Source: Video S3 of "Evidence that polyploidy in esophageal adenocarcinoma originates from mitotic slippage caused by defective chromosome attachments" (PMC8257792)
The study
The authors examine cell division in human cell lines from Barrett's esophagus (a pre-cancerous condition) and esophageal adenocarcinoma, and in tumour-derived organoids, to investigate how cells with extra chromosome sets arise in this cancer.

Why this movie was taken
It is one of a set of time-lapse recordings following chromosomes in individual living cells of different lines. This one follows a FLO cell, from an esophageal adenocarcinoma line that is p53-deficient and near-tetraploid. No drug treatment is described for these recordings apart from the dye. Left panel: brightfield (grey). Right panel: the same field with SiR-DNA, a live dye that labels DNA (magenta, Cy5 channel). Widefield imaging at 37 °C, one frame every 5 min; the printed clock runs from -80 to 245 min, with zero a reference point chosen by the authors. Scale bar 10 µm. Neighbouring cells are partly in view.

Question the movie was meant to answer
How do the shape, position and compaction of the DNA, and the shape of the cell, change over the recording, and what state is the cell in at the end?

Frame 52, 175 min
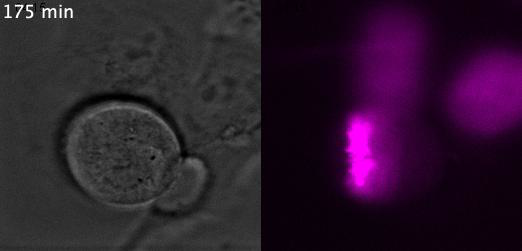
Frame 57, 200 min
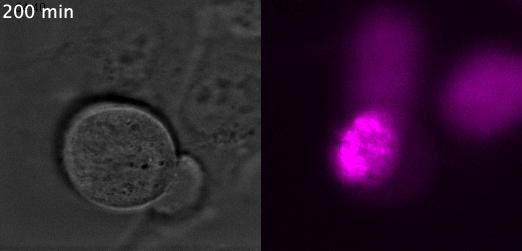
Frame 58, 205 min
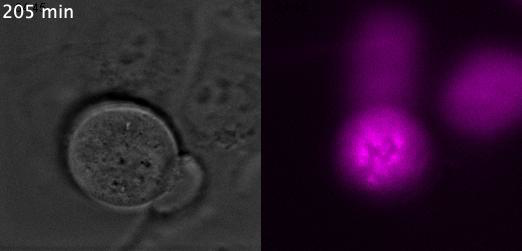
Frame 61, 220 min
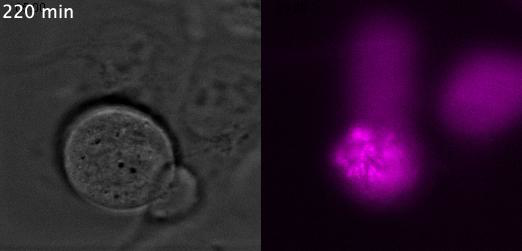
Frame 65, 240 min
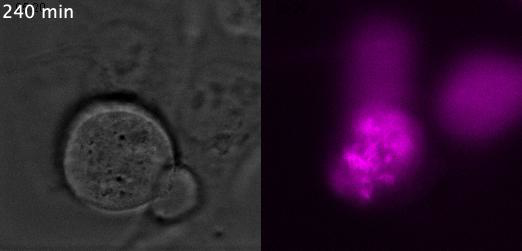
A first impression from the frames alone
Plate loss may be an off-centre plate swinging face-on out of focus, not a failed anaphase. The notes rejected a face-on plate at 205 min because the mass was blurred and larger than at 55 min. They did not combine this with the plate's eccentric position. Before opening, the plate was about 12 µm long and about 3 µm off the cell centre. If such a disc rotates about the cell centre until the spindle points along the viewing axis, three things follow: its image recentres by about 3 µm, it becomes round with an area of about 95-113 µm² (disc 11-12 µm wide), and it shifts about 3 µm in depth and so blurs. The notes measured a 2.5 µm shift, 92-100 µm² and loss of sharpness. One rotation therefore accounts for all three without sister separation. The gradual widening to about 8 µm at 195-200 min would be the intermediate tilt. This weakens the attempted-anaphase reading, although the later scattering from 225 min still needs its own cause.

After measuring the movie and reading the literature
Chromosome plate probably swings face-on before coming apart
In one dividing cancer cell that was stuck for about three hours, the moment when the chromosome plate seems to burst open is probably mostly the off-centre plate swinging round to face the camera, although a single image plane cannot show whether chromosomes were also beginning to separate.

What cannot be settled comes first. This is one cell in one focal plane, without spindle-pole, kinetochore or cyclin B markers. It cannot be shown whether sister chromatids separated along the viewing axis. When the focal plane is left free in a simulation, a thin disc and two stacked sets give overlapping blur.

What is seen is clear. The plate is edge-on at 180 min (12.9 by 5.8 um) and 3.3 um left of the cell centre. At 205 min it is round (12.1 by 10.8 um), nearly centred, dimmer and softer, mostly within one 5-min step. Its diameter equals the old plate length. Neighbour brightness and the cell rim show no focus jump.

A turn of the whole interior should also move the opposite side. Dark granules average 3.3 um right of centre at 130-200 min and -0.5 um afterwards. A threshold-free version has the same sign but is borderline, exceeded by 1 of 23 circular shifts. The granules then overshoot leftwards while the DNA also stays left, so the turn is not strictly rigid, or granules also drift.

A simulated off-centre disc reproduces the width and area at about 40 degrees and at 75-90 degrees; two sets parting in place do not recentre. A loosened ball stays too bright and too sharp at all ten settings tried. No disc setting matched brightness and sharpness together, so the match is approximate.

The recentring does not repeat. S4's plate rounds, but it was only 1.3 um off-centre and stayed so. S1 and S2 divide in-plane. S3 itself shows one earlier, reversible widening at 55 min.

The turn does not explain the ending. From 215 to 245 min clumps and haze become irregular, so real plate loss follows, and some sharp chromatin inside the haze at 205 min means it may already have started. Its cause is untested.

The paper's text says such cells do not enter anaphase; the caption says this one attempted it. Figure 2C prints the frames without mentioning orientation. PMC3149067 already links long metaphase arrest with scattering and spindle rotation, in the order scattering then rotation. What is left is one undrugged cell in which the turn seems to come first. I put rotation as the main cause of the 200-205 min step at 0.72, and absence of any sister separation at only 0.5. The caption's reading is weakened, not overturned.

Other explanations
1. In-place attempted anaphase along the horizontal spindle: two sets 4 um apart keep offset -3.2 um and width 8.4-8.5, so no recentring. In S2 (1 of 1) two sets appear 10 min after a broad plate, with cell elongation. 0.05.
2. Plate loosens into a recentred ball (cohesion fatigue at 200 min): size fits; but in 10 of 10 focus/blur settings the ball stays too bright (p99 about 247 vs 213) and too sharp (0.048-0.063 vs 0.032). Granules freed by a collapsing plate could mimic their shift. Only one ball model was tried. 0.2.
3. Rotation plus 3-6 um separation in depth: NOT distinguishable; with focal plane free, sharpness runs 0.006-0.080 for the disc and 0.006-0.081 for separated sets, overlapping fully. My first-round use of sharpness against it is withdrawn. This is a sub-case of rotation.
4. Focus jump or display artefact: controls steady. 0.03.

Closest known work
PMC3149067 (opened at passages) is nearest: extended metaphase arrest by five perturbations in human cells gives chromosome scattering and full spindle rotation, seen in fixed cells as malorientation to the substrate; scattering preceded rotation (14 cells), and 35% of cells holding a plate under strengthened cohesion showed mild rocking. Same: rotation and plate loss after long arrest. Left as new: an apparent large turn before visible scattering in 1 undrugged cancer cell, and the point that this frame step was captioned as attempted anaphase. PMC3492190 (opened at passages): gradual cohesion fatigue under proTAME; no rotation in passages read. PMC8257792 (source, opened). PMC6240335, PMC5431351, PMC3688943: spindle orientation, search openings only.

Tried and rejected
Sharpness as a test of thin disc against two stacked sets: fails, ranges overlap once focus is free. S4 as a replicate of recentring: offset unchanged. Threshold-free granule centroid: same sign, borderline. Cell aspect ratio: 1.11-1.16 already from 170 min, then noisy (1.13 at 215, 1.03 at 225), uninformative; a mild elongation before the opening cannot be read either way. Profile across the plate: no gap at 185-200, but S2 just before anaphase is also one broad peak, so small separations would be missed. Summed DNA: confounded by clipping. Granules at 65-75 min were also right of centre (+4.6 to +5.9) when the plate was only 0.6-1.1 um left, so they need not always sit opposite the plate.

